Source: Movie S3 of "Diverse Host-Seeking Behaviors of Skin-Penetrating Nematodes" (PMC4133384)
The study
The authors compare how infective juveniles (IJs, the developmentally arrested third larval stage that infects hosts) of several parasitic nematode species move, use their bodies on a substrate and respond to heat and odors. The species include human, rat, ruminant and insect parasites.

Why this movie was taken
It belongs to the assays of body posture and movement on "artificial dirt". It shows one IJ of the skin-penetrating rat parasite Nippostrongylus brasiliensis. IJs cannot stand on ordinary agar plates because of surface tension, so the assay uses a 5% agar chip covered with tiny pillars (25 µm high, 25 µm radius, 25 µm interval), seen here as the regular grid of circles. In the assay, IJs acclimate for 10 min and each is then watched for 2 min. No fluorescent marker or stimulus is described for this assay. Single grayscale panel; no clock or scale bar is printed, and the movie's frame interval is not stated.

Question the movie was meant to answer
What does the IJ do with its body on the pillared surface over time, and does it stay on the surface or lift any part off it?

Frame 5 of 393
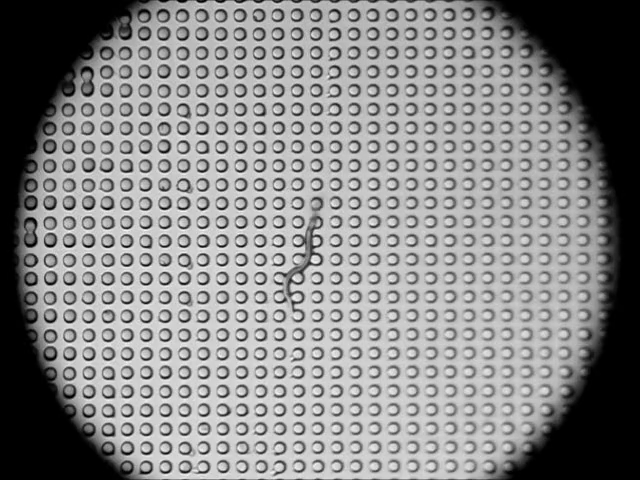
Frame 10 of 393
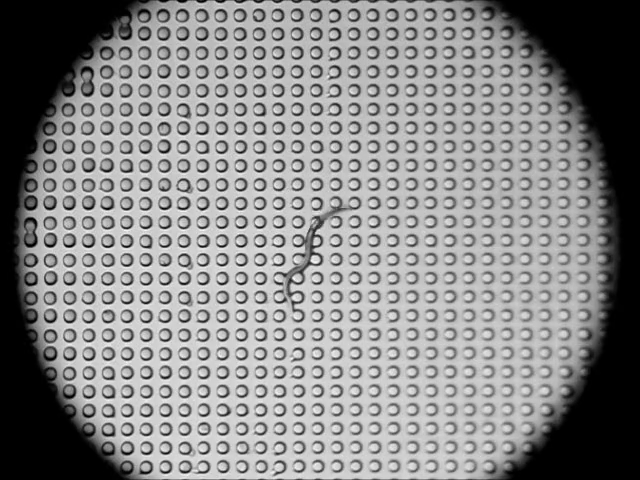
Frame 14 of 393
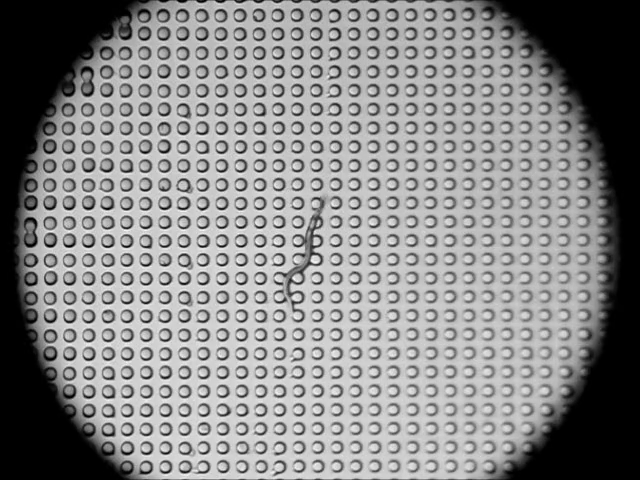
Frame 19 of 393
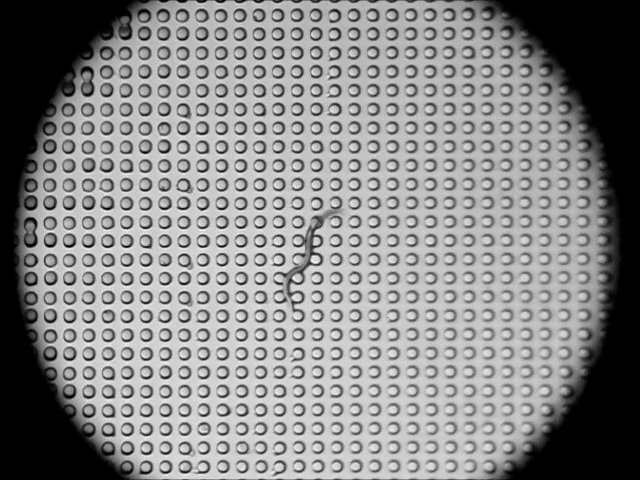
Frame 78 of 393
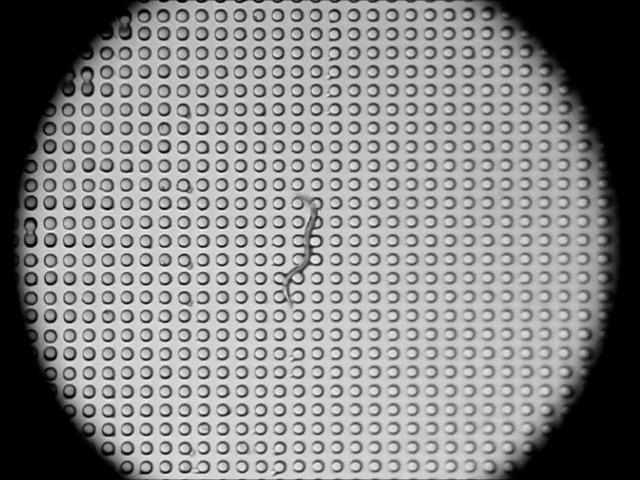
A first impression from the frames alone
The brace changes in abrupt steps during reaches, as if the body zips onto the pillars. The notes describe a slow creep. In the kymograph, the boundary of the seated body instead changes suddenly at about frame 31 and again at about frame 97, then holds for many sweep cycles. Both jumps coincide with the two early long reaches, when the front sharpens or lengthens and has probably come down. Between them the tail creeps gradually. Pillars beside the seated body look brighter or merge with its dark edge, which may mark menisci. One inference is that each dip lets the water film capture another short length of body against a pillar. The larva would then have to restart its stand from a more forward hinge. Surface tension is known to hold nematodes to agar, but stepwise capture during nictation would be a distinct mechanical account of the creep. A sideways snap across the sampled line could also give a sharp step without any real advance.

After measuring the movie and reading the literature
Standing worm larva becomes anchored one pillar further
While one rat-parasite larva stood waving its front end, a further stretch of its body, a little under one pillar spacing, shifted sideways against the pillars and then stayed still without the tail jumping forward; whether a water film, the pillar walls or the larva's own muscles held it there was not tested.

Tests that could not be run or failed come first. Whether a water film holds the body cannot be tested in this movie. The pattern was clear in 1 of 2 reported steps in 1 larva, and in 0 of 1 other pillar movie: the Str. ratti larva in S4 keeps its moving part's rear limit at median y about 162-171 until it lowers its front and crawls off.

The N. brasiliensis larva braces its rear among pillars and sweeps its front. At frame 31 the hinge shifts sideways and the pillars beside it at y=241 change within 1-2 frames, far beyond their usual variation. Gaps beside the left pillar then stay dark; on the right the lower gap was already dark and the upper lightened. The body at y=231, which had followed each sweep (slope 0.123, r 0.85), settles by about frame 40 and afterwards no longer follows (slope 0.001), while y=212 still ranges about 17 px. The rear limit of motion moves from y=239 to 224, 0.8 of a pillar pitch. Drift and the single global jump at frame 251 do not explain this; codec skipping limits timing to 1-2 frames.

The second step is weak: a sideways shift at y=222 at frames 97-98, little darkening, and a 4-px change in the limit of motion.

Neither is an advance: the tail edge stays at 311 across the first and changes by 1 px at the second. The kymograph steps are sideways crossings of its line.

The proposed trigger, a dip of the front, fails for event 1, where sharpening comes afterwards. Both events fall at leftward extremes of the swing, but frame 2, frame 115 and many later extremes were as far left or further without a step.

Water-film capture remains my best reading of event 1 at 0.5, with muscular re-posturing and a mechanical click between pillar walls unexcluded. Junctions beside the tail vanish as it slides away, at 3 of 3 sites, showing that they track contact; their loss is gradual, so they do not show capillary snap.

The source paper reports only nictation frequency. That water films restrict worms on agar is known, and the pillar-chip papers I opened do not describe stepwise seating in the passages read. The original micro-dirt paper was not found. What is left is one episode in one larva: a modest new case of a known kind.

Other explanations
(1) Muscular re-posturing: the larva straightens or stiffens the hinge, and pillar contact follows. Fits the 8-frame settling and the swing timing; leaves the abrupt 1-2 frame pillar change less explained. Not tested. 0.25 for event 1, 0.4 for event 2.
(2) Mechanical click: a body of about 25 um drops into a 25 um gap and is held by pillar walls alone. Fits the sideways shift and hold; dark gaps could then be refraction. Not tested. 0.2 for event 1, 0.2 for event 2.
(3) Sideways crossing of the sampled line with no change of seating: correct about the kymograph steps; as a full account, against by the lost coupling and new contact at event 1. 0.03 for event 1, 0.2 for event 2.
(4) Codec, drift or splice: against by checks except for 1-2 frames of timing. 0.02 or less.
(5) Smaller swings rather than a hold: against at event 1, as y=212 still ranges about 17 px; NOT excluded after event 2, when y=212 ranges only 8 px or less.

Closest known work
Nearest: PMC2430527 (opened, passages). Same: surface tension of a thin water layer presses worms to agar and restricts lateral movement; agar posts. Differs: liquid-filled array, crawling and swimming, no standing. What is left as new is only that, in one standing larva, the held part lengthened by 0.8 of a pillar pitch in one episode.
PMC10393159 (opened, passages): same 75 um post arena, automated scoring of nictation; no stepwise seating in passages read.
PMC5561207 (opened, passages): nictation genetics on micro-dirt; population ratios.
PMC4133384 (source, opened, passages). Its ref 18, the original micro-dirt paper, was not found in the searches and not read, so novelty is uncertain. Searches: checks.

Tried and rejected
Rejected: global drift or splice at the steps; tail jump; front lowering before event 1; abrupt release at the tail (gradual); my earlier statement that junctions appear on both pillars (left only); my earlier statement that motion stops within 1-2 frames (settles by about frame 40).
Weak methods: centroid at y=193 failed because the front leaves that row. The SD>12 hinge measure was contaminated by the tail. Body-texture tracking had low correlations in several windows and was not used. The tail edge is thresholded against a late reference and saturates after frame 271; its early 319 to 311 partly reflects a pillar. A pillar scan is confounded where the front swings over pillars, in S3 at y=203-222 and in S4 at (427,183), which jumps 14.7 at frame 68. The S4 pillar (427,155) changes by 14.2 around frame 155, during crawling, with a 3-frame jump of only 3.6.

